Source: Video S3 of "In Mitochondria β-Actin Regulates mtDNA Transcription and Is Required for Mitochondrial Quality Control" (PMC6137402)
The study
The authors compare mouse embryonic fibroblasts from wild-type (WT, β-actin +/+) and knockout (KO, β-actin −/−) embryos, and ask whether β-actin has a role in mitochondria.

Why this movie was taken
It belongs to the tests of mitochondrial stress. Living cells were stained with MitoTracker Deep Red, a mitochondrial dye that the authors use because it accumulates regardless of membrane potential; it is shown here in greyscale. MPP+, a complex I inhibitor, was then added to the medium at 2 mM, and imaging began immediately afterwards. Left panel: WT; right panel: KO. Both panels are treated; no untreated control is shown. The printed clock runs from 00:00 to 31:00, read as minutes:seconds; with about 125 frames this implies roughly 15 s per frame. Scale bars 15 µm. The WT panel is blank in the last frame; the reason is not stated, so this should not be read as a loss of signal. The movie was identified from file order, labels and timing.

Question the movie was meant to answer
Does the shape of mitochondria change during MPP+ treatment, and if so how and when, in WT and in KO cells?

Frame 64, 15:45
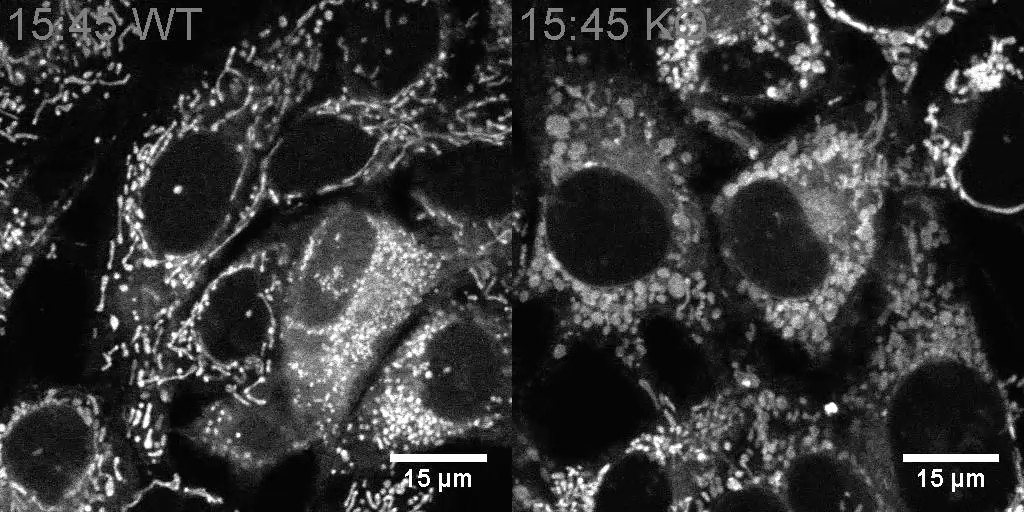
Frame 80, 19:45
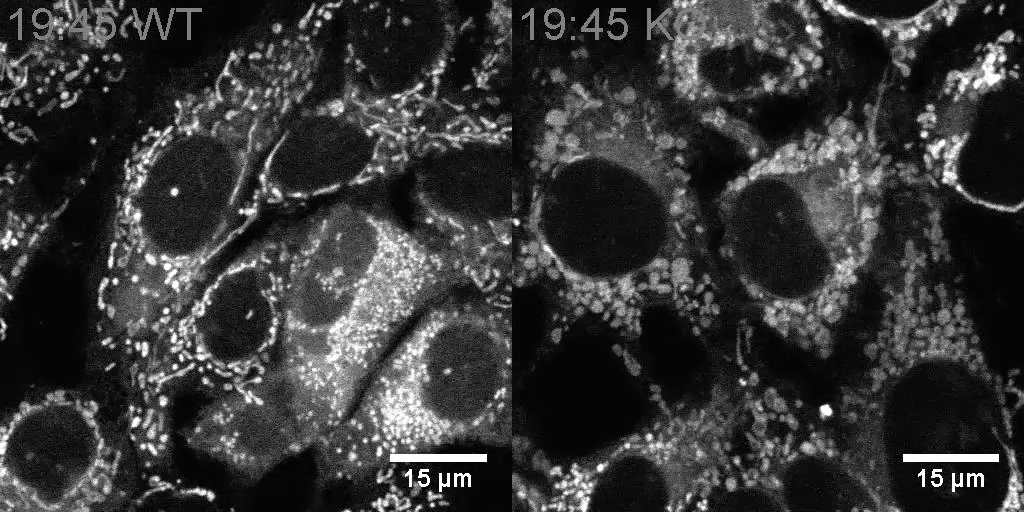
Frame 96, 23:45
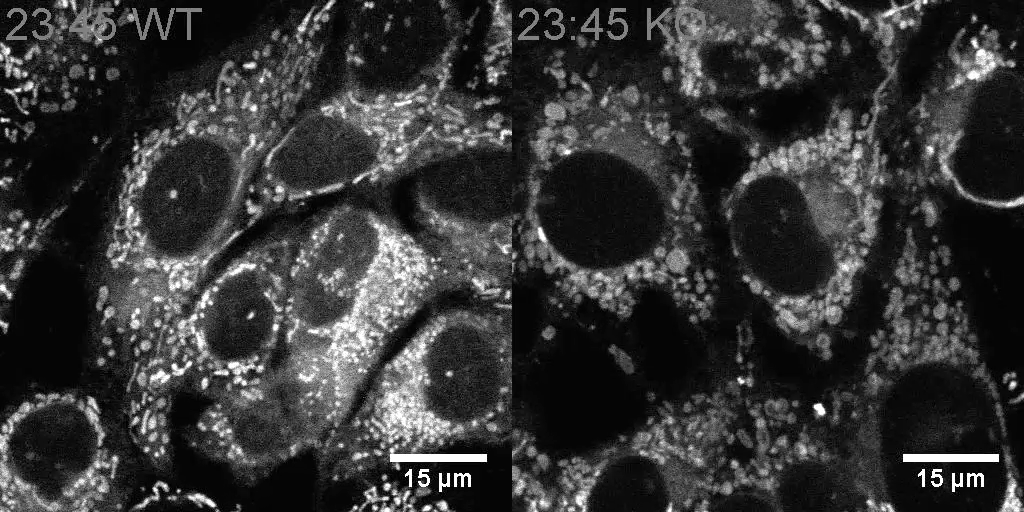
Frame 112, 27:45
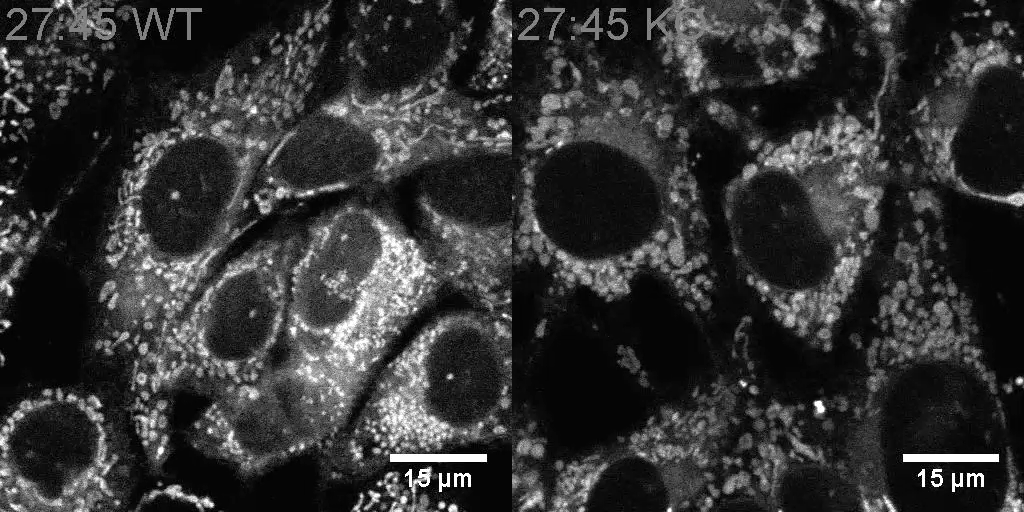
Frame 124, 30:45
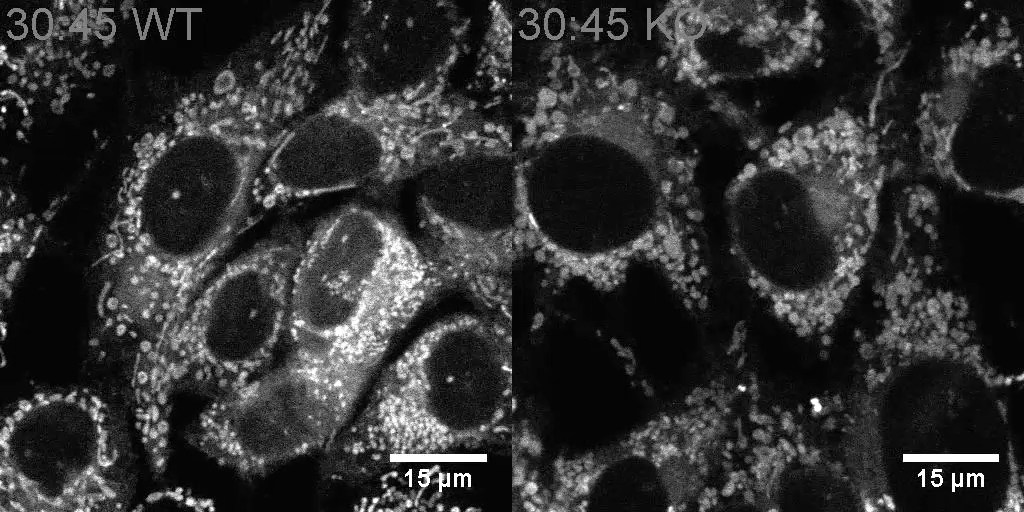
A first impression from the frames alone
Mitochondria pressed against the nuclear rim stay thin and bright while the rest of the cytoplasm becomes pale spheres. Seen: from about 16:00 to 31:00 a narrow bright streak hugs the lower-left nuclear margin of the left KO cell, with shorter bright spots at the upper-left rim at times. Nearly all other mitochondria in that cell are pale and swollen. A thin tubule already lay along this margin in the early frames. Slender threads also persist by the far-right KO nucleus. Inference: a mitochondrion confined between nucleus and plasma membrane, or tethered to the nuclear envelope, may be mechanically prevented from rounding, or may keep a different ion or calcium environment. A large sphere seen edge-on between two membranes, or refractive or optical brightening at the cell edge, could look similar. The notes mention surviving threads but not this preference for the nuclear rim.

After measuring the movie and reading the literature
Thin mitochondria at some nuclear rims
Thin mitochondria are still seen against the edge of 4 of 9 nuclei after most others have rounded up under the drug, but the streak that prompted the finding only appeared midway and 5 of 9 nuclei kept none, so no protection by the nucleus is shown.

The claim is that mitochondria at the nuclear rim stay thin and bright while the rest swell. Its decisive tests, depth stacks, an envelope marker and survival tracked against distance from the nucleus, cannot be run on one optical plane, and its showcase fails on timing.

In the left KO cell a bright streak does hug the lower-left nuclear border from about frame 61-65 to the end, 1.7-2.8 um long and 0.5-1.1 um wide, about twice as bright as the neighbouring ring of spheres. Fig. S1E shows part of it in the MitoTracker channel against the Hoechst-stained nucleus, without comment. It is not a survivor that can be followed: the early rod at that place has gone by frame 9, and the streak builds up at frames 57-65 out of crowded material. Entry from another depth, sliding along the rim and flattening all remain open.

I then scored nine nuclei by eye. Thin strands are present late at four: left KO (the late streak), far-right KO, lower-right KO and upper-middle WT. They are absent at five. The WT upper-middle cell is the best case for the reader: its rim rods remain 0.8-0.9 um wide to frame 124 while most mitochondria in the cell have become round or ring-like. The far-right KO cell is weaker because all of it responds late, and the lower-right KO strand fades from about 150 to 48 grey levels. Against a rule, rim threads in two WT cells turn into beads, and spheres sit on the central KO rim. Threads also survive away from nuclei.

Counting objects in the left KO cell with the streak sector removed, elongated ones make up 37% at the rim and 19% outside at the start, and 25% and 16% at the end. The rim excess is thus older than the rounding; it lasts, but does not grow. In the central KO cell the rim starts poorer in elongated forms and ends level, which is relatively in favour of retention. Untreated KO cells already show both beads and thin strips at nuclear rims.

So thin rim strands are seen in 4 of 9 nuclei, WT as well as KO. Pre-existing alignment with uneven rounding is enough to explain them; confinement in thin cytoplasm is possible but untested. Incomplete conversion to spheres has a precedent in uncoupled cells (PMC5762872), while stressed mitochondria gathered at the nucleus are described elsewhere as fragmented (PMC13419819). What is left is a description worth a depth-resolved repeat, not a mechanism.

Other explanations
(1) Confinement in very thin cytoplasm between nucleus and cell edge prevents rounding, about 20%. For: strands at KO far-right, KO lower-right and WT upper-middle lie where the nucleus faces a dark gap or cell border; relative rim excess in left KO persists. Against: 5 of 9 nuclei lack strands; WT lower-left threads on an outward-facing rim become beads bulging outward; spheres on the KO central rim; early rim rod and upper-left thread of the left KO cell are lost; threads survive away from nuclei.
(2) Nuclear-envelope tether or local calcium/ion niche, about 3%; no marker, untested.
(3) Swollen mitochondrion squeezed or seen edge-on (for the streak), about 12%. For: emerges from crowded material, size fluctuates. Against: about twice as bright as spheres thick enough to fill the section (inference).
(4) Optical or display artefact, about 5%. Against: follows the nucleus and stays in one sector.

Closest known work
Nearest opened: PMC5762872 (passages read): after CCCP most mitochondria shorten from tubes to indented spheroids without fission. Same: rounding after loss of potential, with 'most' rather than all. Different: CCCP, no nuclear-rim comparison in the passages read. PMC13419819 (preprint, passages): stressed mitochondria fragment, cluster at the nucleus and make more contacts, i.e. not protected. PMC12396426 (commentary, passages): confinement makes mitochondria cluster at and indent the nucleus; no rounding test. PMC9527904 (passages): perinuclear heart mitochondria are rounder and, in failing cells, more prone to depolarise. PMC2680654 (abstract only): mitochondria differ by region within a cell. PMC6137402: source. Left as new: only the description of thin rim strands at 4 of 9 nuclei under MPP+; no mechanism.

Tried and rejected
Threshold segmentation of nuclei failed; replaced by a ray-cast Fourier fit, checked by overlay for left KO and central KO. Fits for two WT nuclei were visibly wrong, so their shell numbers are not used and WT is scored by eye only. Whole-panel registration was mostly zero with an outlier, not used. My first reading, that there is no rim preference and only late-responding cells keep strands, was too strong: WT upper-middle and the persisting relative excess in left KO contradict it. WT upper-left is scored as no, with a faint diffuse line on its right side. Three further WT nuclei (top, right edge, lower right) and two KO nuclei at the bottom edge were cut off or too crowded and are not counted among the 9.

